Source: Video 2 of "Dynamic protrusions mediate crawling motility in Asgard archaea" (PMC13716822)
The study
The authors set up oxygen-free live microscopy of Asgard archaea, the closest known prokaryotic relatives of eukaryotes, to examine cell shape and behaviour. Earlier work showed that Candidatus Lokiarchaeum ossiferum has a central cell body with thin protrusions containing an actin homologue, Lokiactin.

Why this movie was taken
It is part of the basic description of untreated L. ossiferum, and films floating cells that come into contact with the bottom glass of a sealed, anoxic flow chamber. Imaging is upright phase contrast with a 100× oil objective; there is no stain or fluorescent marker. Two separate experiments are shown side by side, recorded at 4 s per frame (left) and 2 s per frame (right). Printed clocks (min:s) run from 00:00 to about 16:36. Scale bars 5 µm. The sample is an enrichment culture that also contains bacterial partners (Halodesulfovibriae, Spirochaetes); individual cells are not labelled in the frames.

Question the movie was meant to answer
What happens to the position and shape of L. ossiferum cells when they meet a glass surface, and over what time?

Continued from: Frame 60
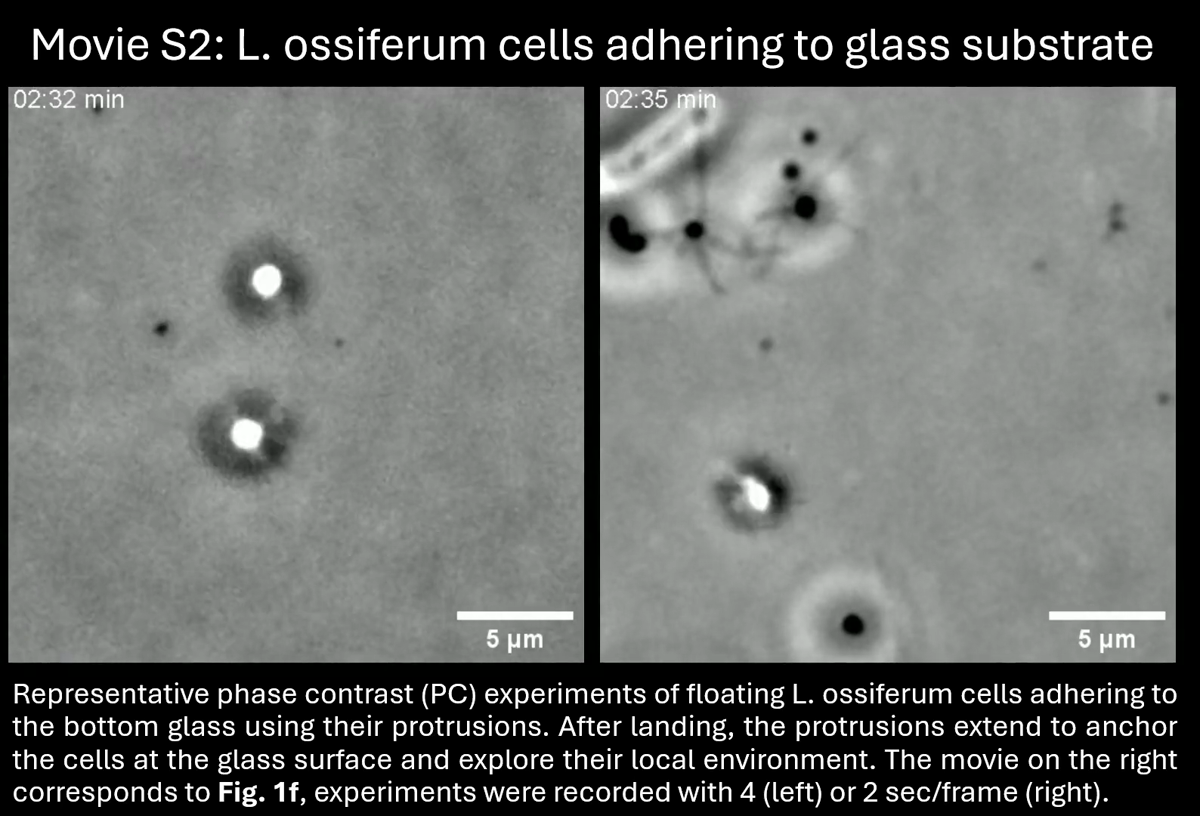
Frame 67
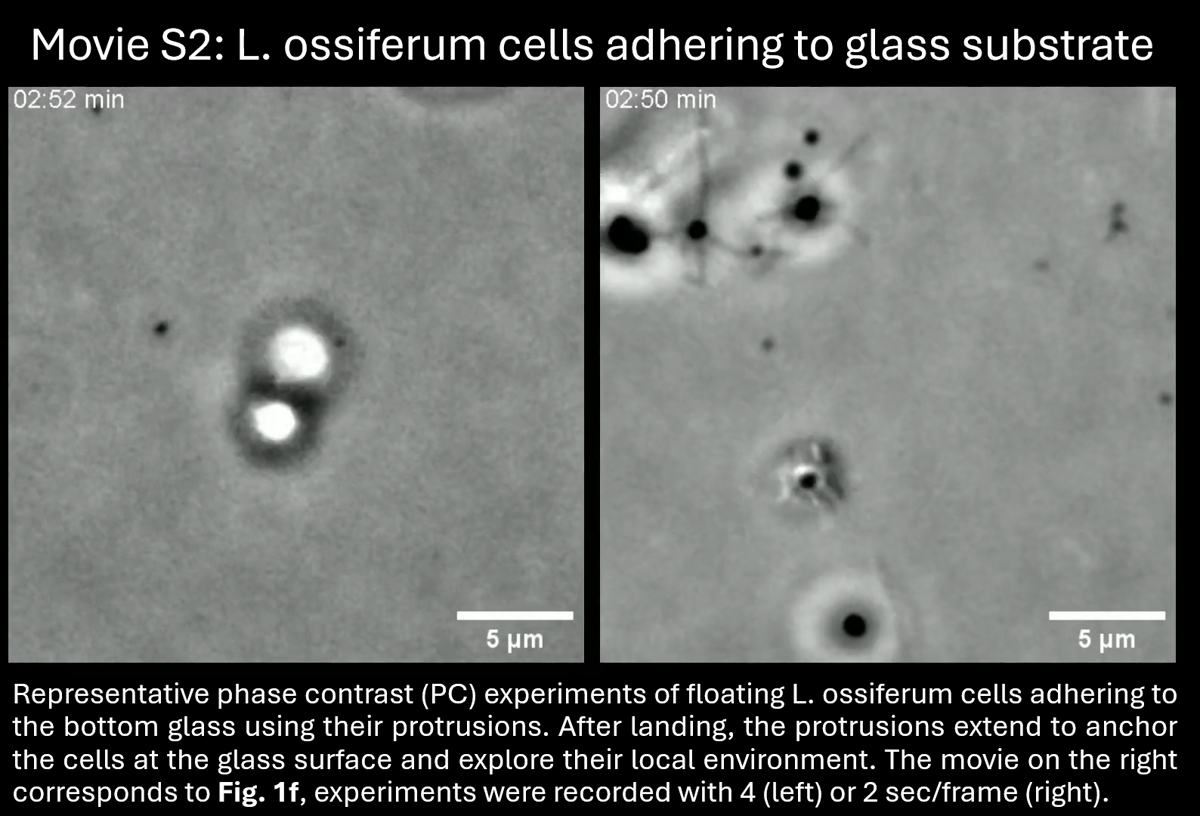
The Lokiarchaeum cell in the right-hand experiment touches down again, pauses and then slips free. It moves about 2 µm into sharp focus by 02:40, with a dense body and spikes fanning out. Over the next 5 s the body shifts only about 0.3 µm while its visible spikes change, so it was probably pivoting, perhaps on a brief protrusion contact. By 02:50 it has jumped about 2.2 µm and blurred into a speckled body. Any grip was weak, and chance slowing by Brownian motion remains possible.

In the cluster, the curved process swings to point almost straight away from its fixed body, supporting a flexible protrusion on an anchored cell. A dark dot also appears among neighbouring processes; it could be a swelling or a trapped particle.

On the left, the two cells separate to about 9 µm, then close to about 3 µm with their depths still changing independently. That fits wandering better than lasting linkage, and neither has landed.

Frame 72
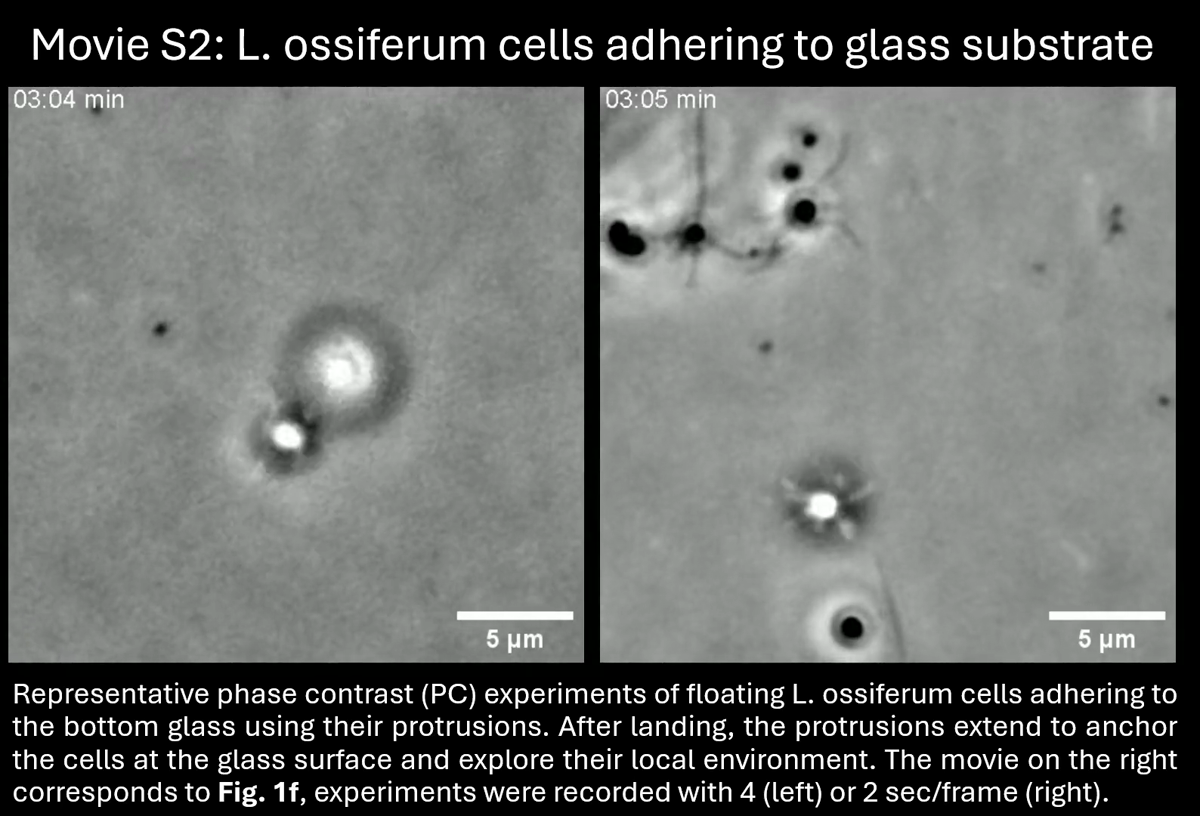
The Lokiarchaeum cell in the right-hand experiment stays near the glass and moves less, but it is not clearly anchored. Its steps fall to roughly 0.9, 0.3 and 0.7 µm per 5 s as its spikes change orientation and the body edges toward the lone attached cell. Weak protrusion contacts or surface drag could slow it, but an earlier pause like this ended in escape. Its turn to a bright centre by 03:05 need not mean it rose, because the attached cells sharpen together and the focal plane has probably shifted. That shift also reveals a fine process 4–5 µm long beside the lone body, which was faintly present before and so has not newly grown.

On the left, the lower cell comes closer to focus, showing short dark spokes by 03:04, and its steps shrink from about 1.2 to 0.3 µm per 4 s. Its neighbour retreats to greater defocus and keeps moving 1–2 µm per step, so the slowing is specific to the lower cell. This could be a first contact, though one short step is not landing.

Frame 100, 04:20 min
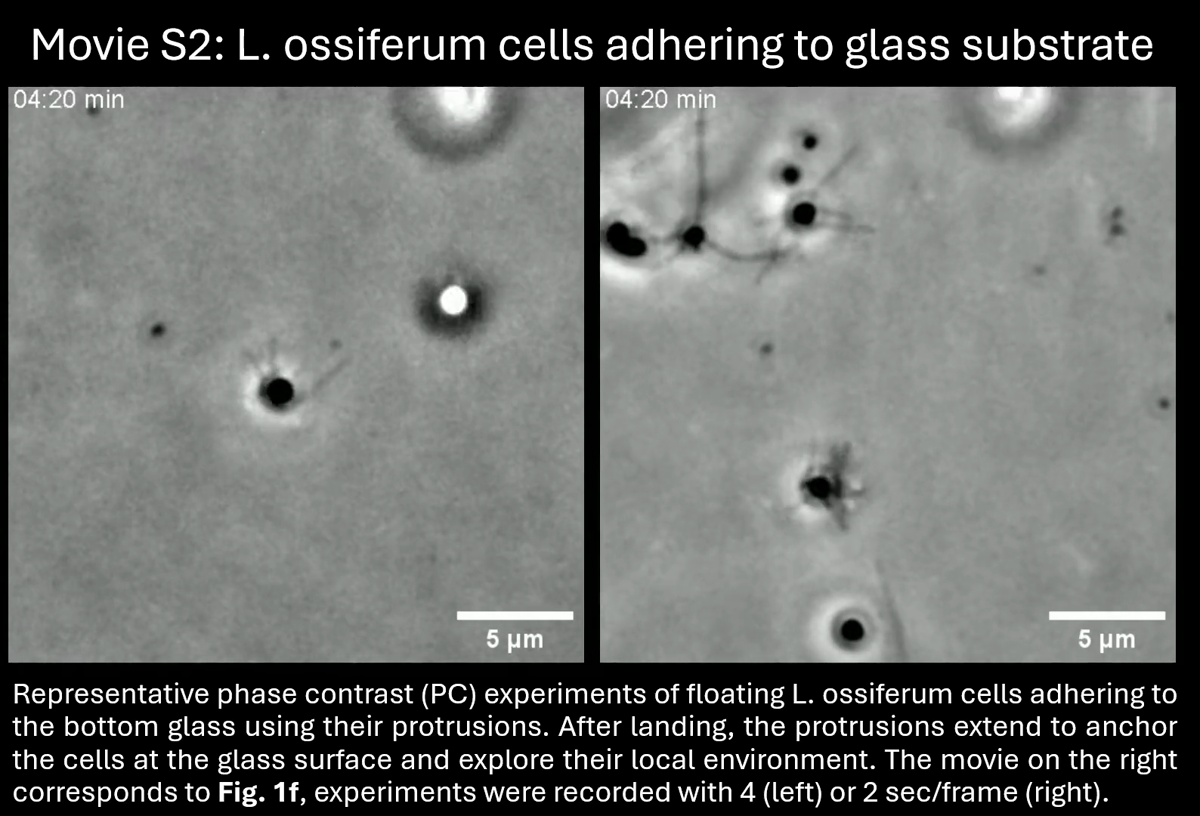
Both Lokiarchaeum cells now appear to be held on the glass, the first pauses to outlast the earlier slips. On the left, the lower cell has landed by 03:20 as a dense, sharp body with a process about 3 µm long, supporting the possible contact I suggested at 03:04. It then creeps only about 1.5 µm in 60 s, while its floating neighbour still jumps up to 4 µm in 12 s. Slow sliding or rearranging contacts could explain the creep; active pulling is unproven.

On the right, the cell still moves about 2 µm by 03:20 and 1 µm by 03:30. From 03:40 its body stays within about 0.6 µm for 40 s, while its one-sided fan of protrusions keeps changing shape. Several protrusion contacts probably now share the hold, leaving others free to move. Clear lengthening is not visible.

In the cluster, processes reorient around fixed bodies, again showing anchorage with flexible protrusions.

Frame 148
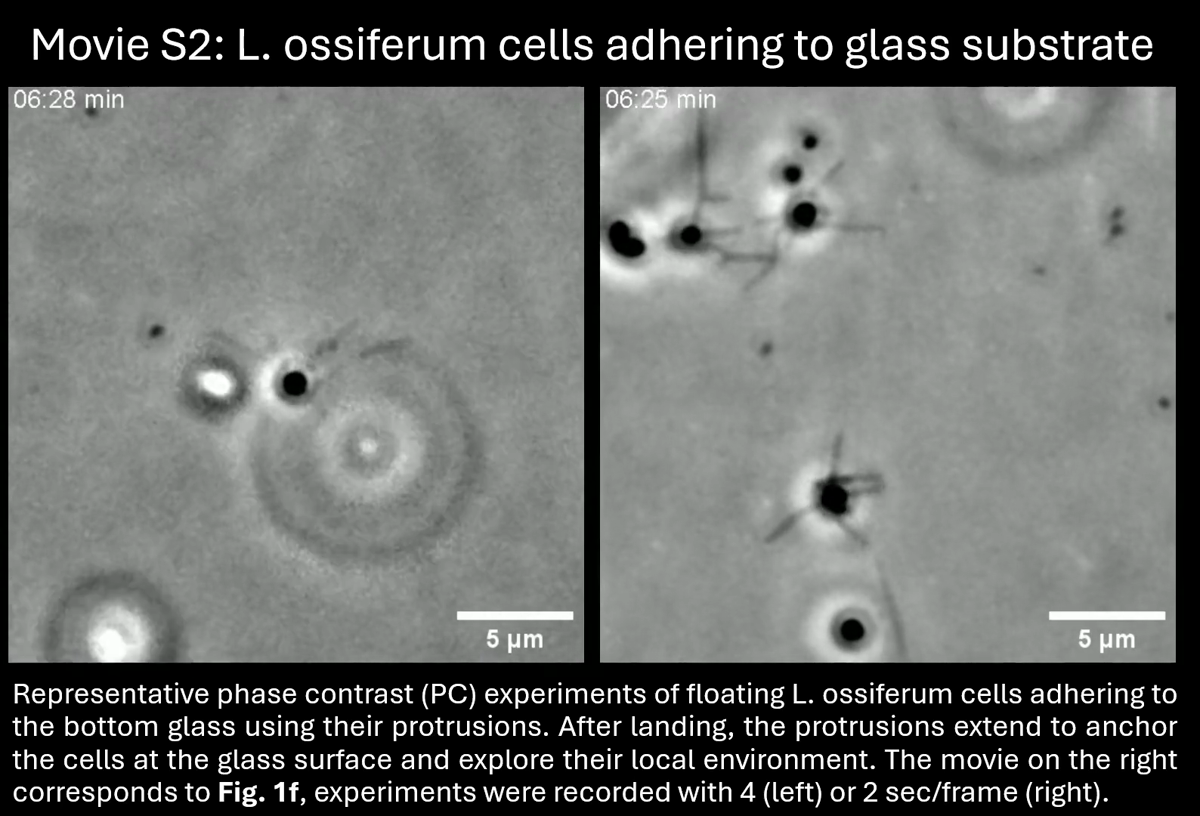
Both Lokiarchaeum cells are now anchored, and their protrusions spread from the compact body over the glass. On the right, the body shifts only about 0.5 µm in two minutes, while its one-sided fan, reaching roughly 2 µm, gives way to spikes all round by 05:00. One straight process points toward the lone body, reaching about 3 µm by 05:40 before swinging and shortening. A second, on the side away from it, stays sharp and lengthens from about 2.4 µm at 05:00 to 3.5 µm at 06:25. Widely spaced contacts would resist tumbling better than a one-sided hold.

On the left, the body creeps about 0.8 µm over the glass by 05:44, then stops. Its longest process goes from about 3 µm at 04:20 to roughly 5 µm by 05:44–06:28, and by 05:00 another emerges on the opposite flank. Growth, perhaps driven by Lokiactin assembly, is now plausible, but tilted protrusions settling flat into focus would look similar. A floating cell repeatedly overlaps the anchored one without visibly dislodging it; its different focus suggests it passes above. Neither body visibly flattens, so attachment mainly rearranges the protrusions.

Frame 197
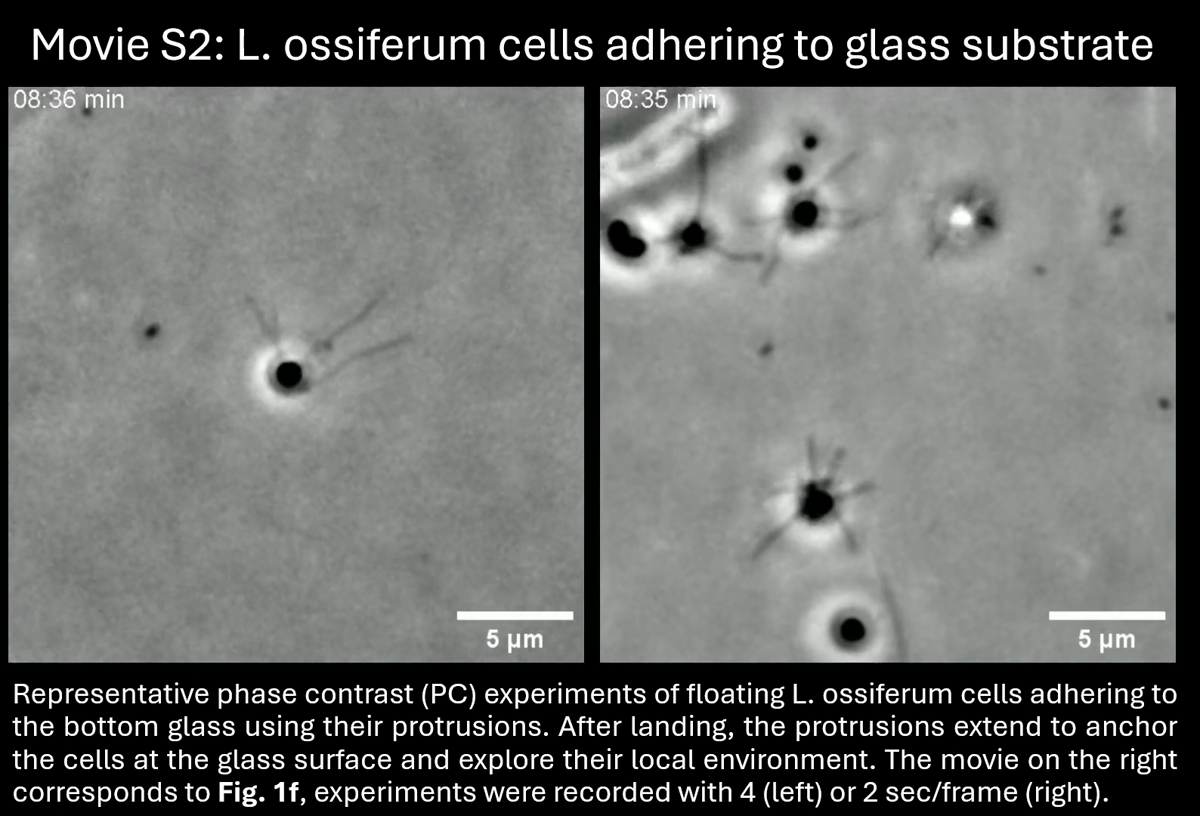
The two anchored Lokiarchaeum cells stay on the glass while they remodel their protrusions. On the left, one process lengthens from about 4.5 µm at 06:48 to 5.5 µm, while its partner stays near 5.5 µm and the body shifts no more than about 0.4 µm. The dark dot along the growing process is not part of it: the same speck lay on this glass from the start of the movie. Measured against the speck, the tip moves outward by more than a micrometre, so growth, perhaps by Lokiactin assembly, is likelier than before. Where material is added cannot be told, and settling flat into focus remains possible. The process on the opposite flank swings, so not every protrusion is pinned.

On the right, the body holds nearly still until 08:15, then moves about 0.7 µm toward its longest process. That process's tip hardly moves, so the gap shrinks from about 4.1 to 3.5 µm. Tension along an attached protrusion could do this, but release of contacts opposite would look similar.

Suspended neighbours still come and go. A newcomer near the cluster shows dark dots and a process by 08:35, probably another Lokiarchaeum starting its approach.

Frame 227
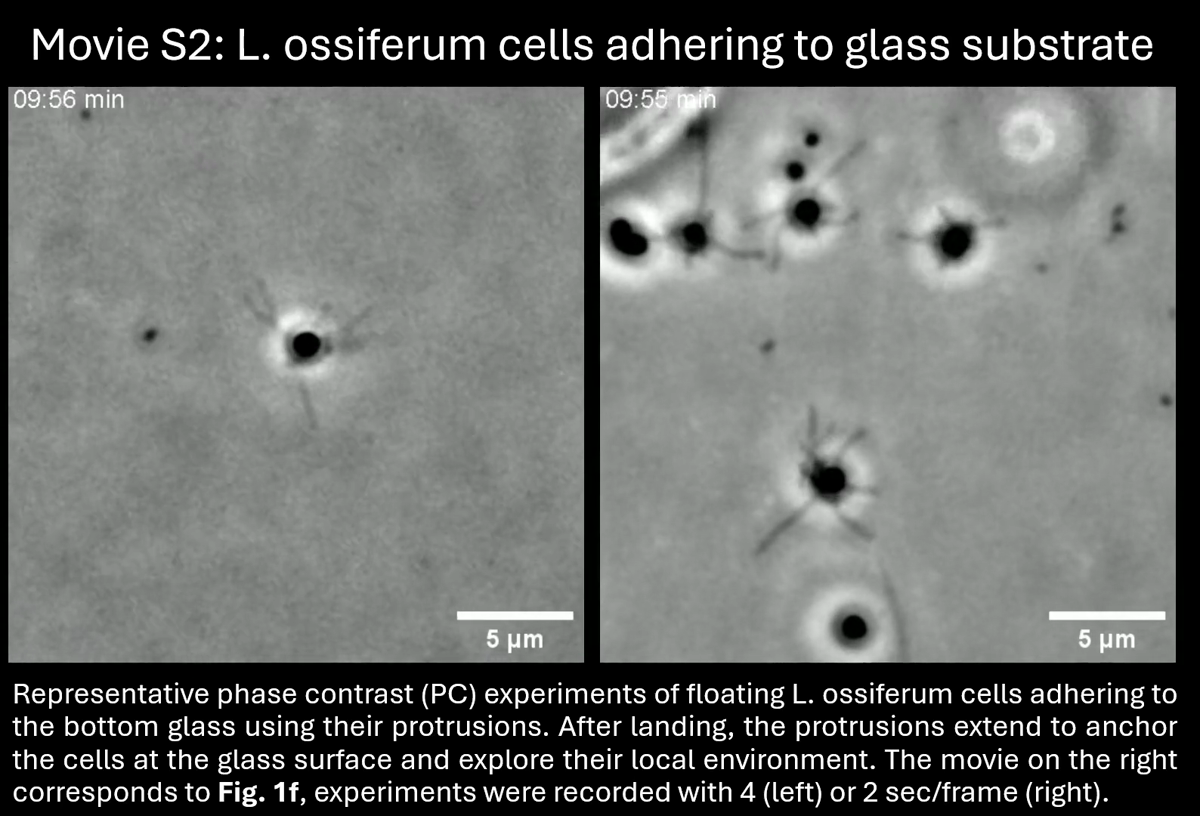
A third Lokiarchaeum cell now anchors on the glass, beside the cluster. The newcomer still moves 2 µm or more at a time and turns between 08:35 and 09:00, then from 09:15 stays within about 0.3 µm for 40 s. Processes on opposite flanks are already sharp at 09:15, while the body becomes rounder and denser by 09:55, so protrusions probably made contact before the body settled.

Anchored cells also shift. On the right, the body slides about 1 µm away from the lone cell, largely by 09:30. The tip of its longest process swings but returns to nearly the same place, and the gap lengthens from about 3.5 to 4.4 µm. This reverses the earlier approach: the process pays out or extends, so steady shortening is unlikely. Another process swings away from the lone body within seconds near 09:30.

On the left, the body crawls about 1.5 µm over the glass before stopping near 09:28. Two prongs now diverge from one flank, as a branch or as two processes sharing a base. A new process appears on its trailing side, reaching 3.6 µm, by growth or by tilting into focus. Its long process looks much shorter between 09:40 and 09:56; retraction and lifting off the glass are both possible.

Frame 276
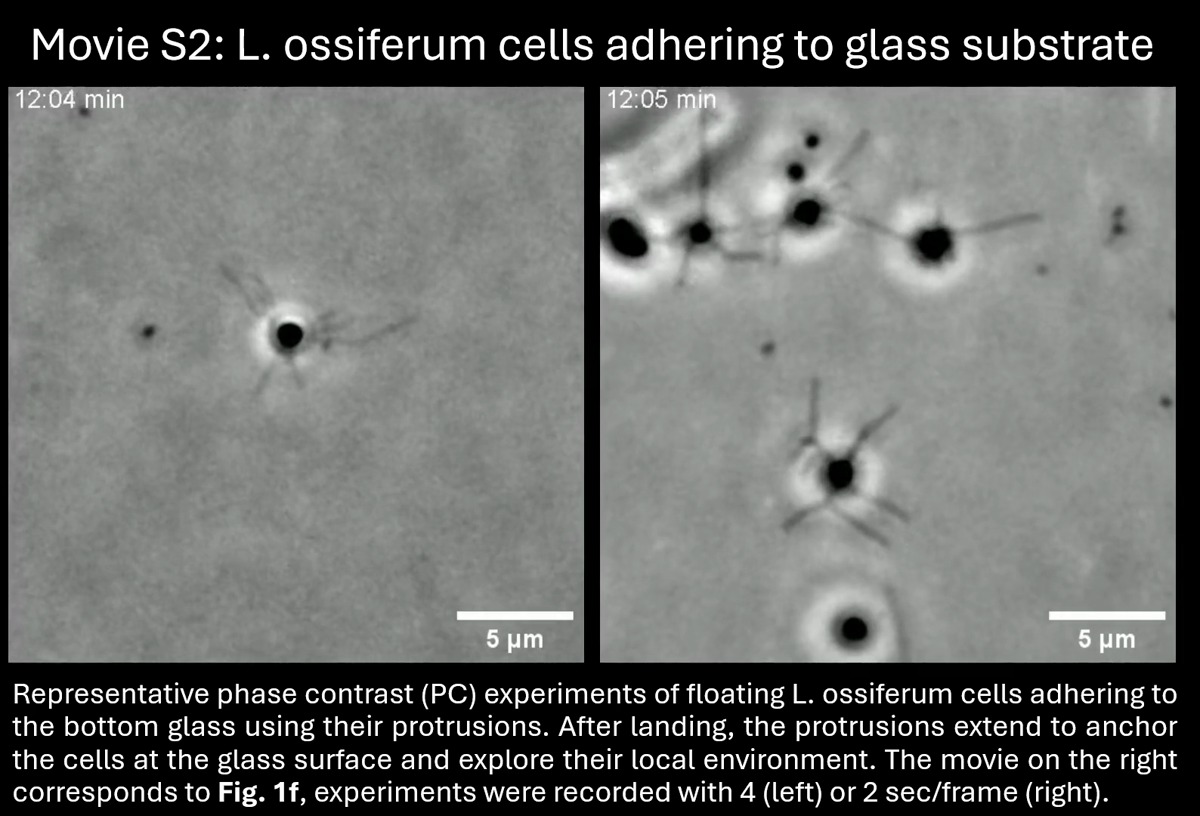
The anchored Lokiarchaeum cells now extend their protrusions, most clearly in the newcomer beside the cluster. Its two opposite processes stay sharp while their tips advance outward in both directions, from about 2.4 µm each to 4.7 µm on the far side and roughly 4 µm toward the cluster. Body sliding, about 0.9 µm toward the cluster, cannot lengthen both, so this is the best evidence yet for growth, perhaps by Lokiactin assembly, at around 1 µm per minute. The cluster-facing tip reaches a neighbour's process in projection; contact is unproven.

Other protrusions change independently. On the left, the long process gradually returns from about 3 to 5.5 µm, while one on the trailing flank fades and shortens. Regrowth fits, but re-entry into focus cannot be excluded. The right-hand cell extends two processes to nearly 4 µm, one carrying a bead that shifts about 1 µm outward by 11:40, while its formerly stable long process shortens late. That tip contact was therefore temporary, and losing it did not release the cell.

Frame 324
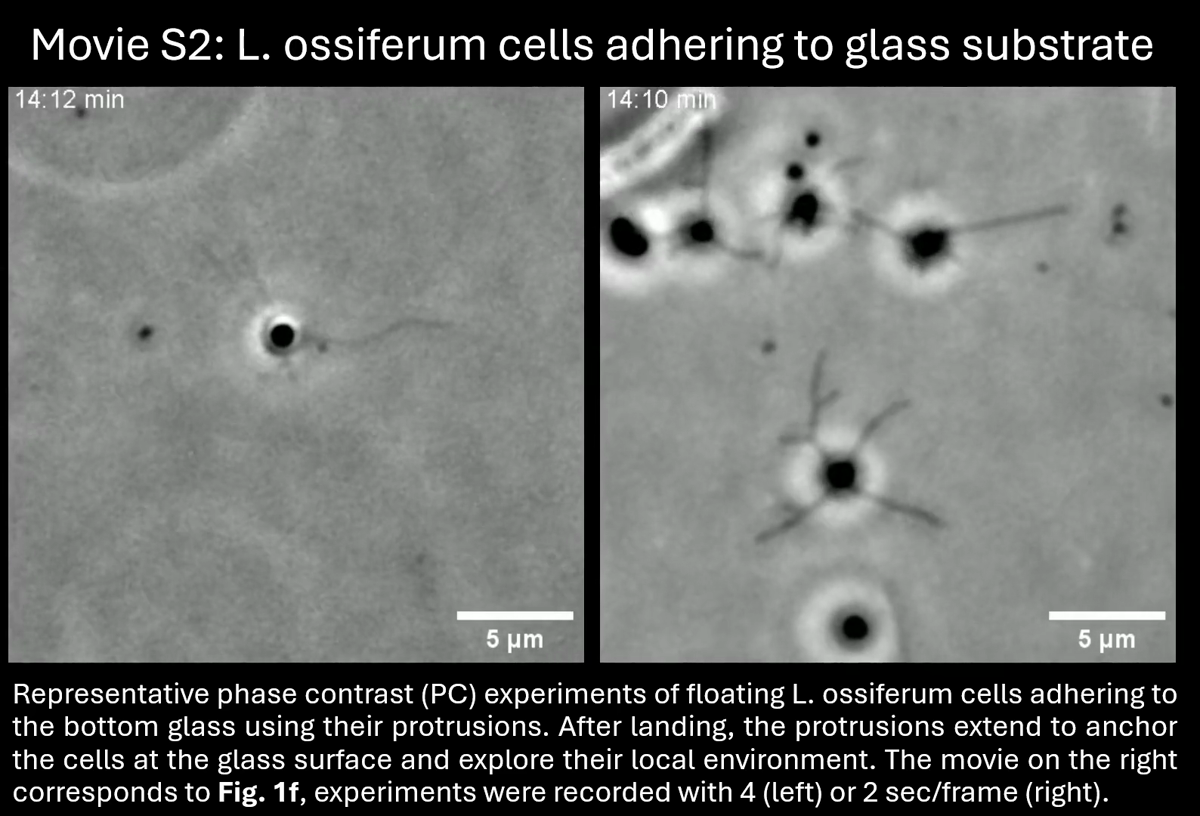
The anchored Lokiarchaeum cells keep extending protrusions while their bodies stay almost still, so lengthening no longer depends on body sliding. The newcomer's outward process advances steadily from about 4.8 to 6.2 µm, roughly 0.7 µm per minute, staying sharp throughout. That strengthens the case for growth, perhaps by Lokiactin assembly, though the filament itself is unseen.

The right-hand cell's upper process reaches about 5.4 µm and carries a moving side structure. Its bead, near the base until 13:05, opens into a short side branch by about 13:20, and the branch point moves outward some 2 µm by 14:10 although the body does not move. Between 14:00 and 14:05 the branch points to the other side of its parent, probably by swinging. A branch point that travels fits a twig or membrane bulge carried along the process, or two processes from one base zipping together. Fixed cells of this species also bear branched, bulbous protrusions [PMC9834061]. A process in the cluster similarly shows a bead and then a brief side twig. One of the right-hand cell's lower pair is lost or merges with the other.

On the left, one wavy process extends from about 5.4 to 7.3 µm. A flank process also reaches about 5.4 µm before fading, and others fade too, through retraction or lifting out of focus, without releasing the body.

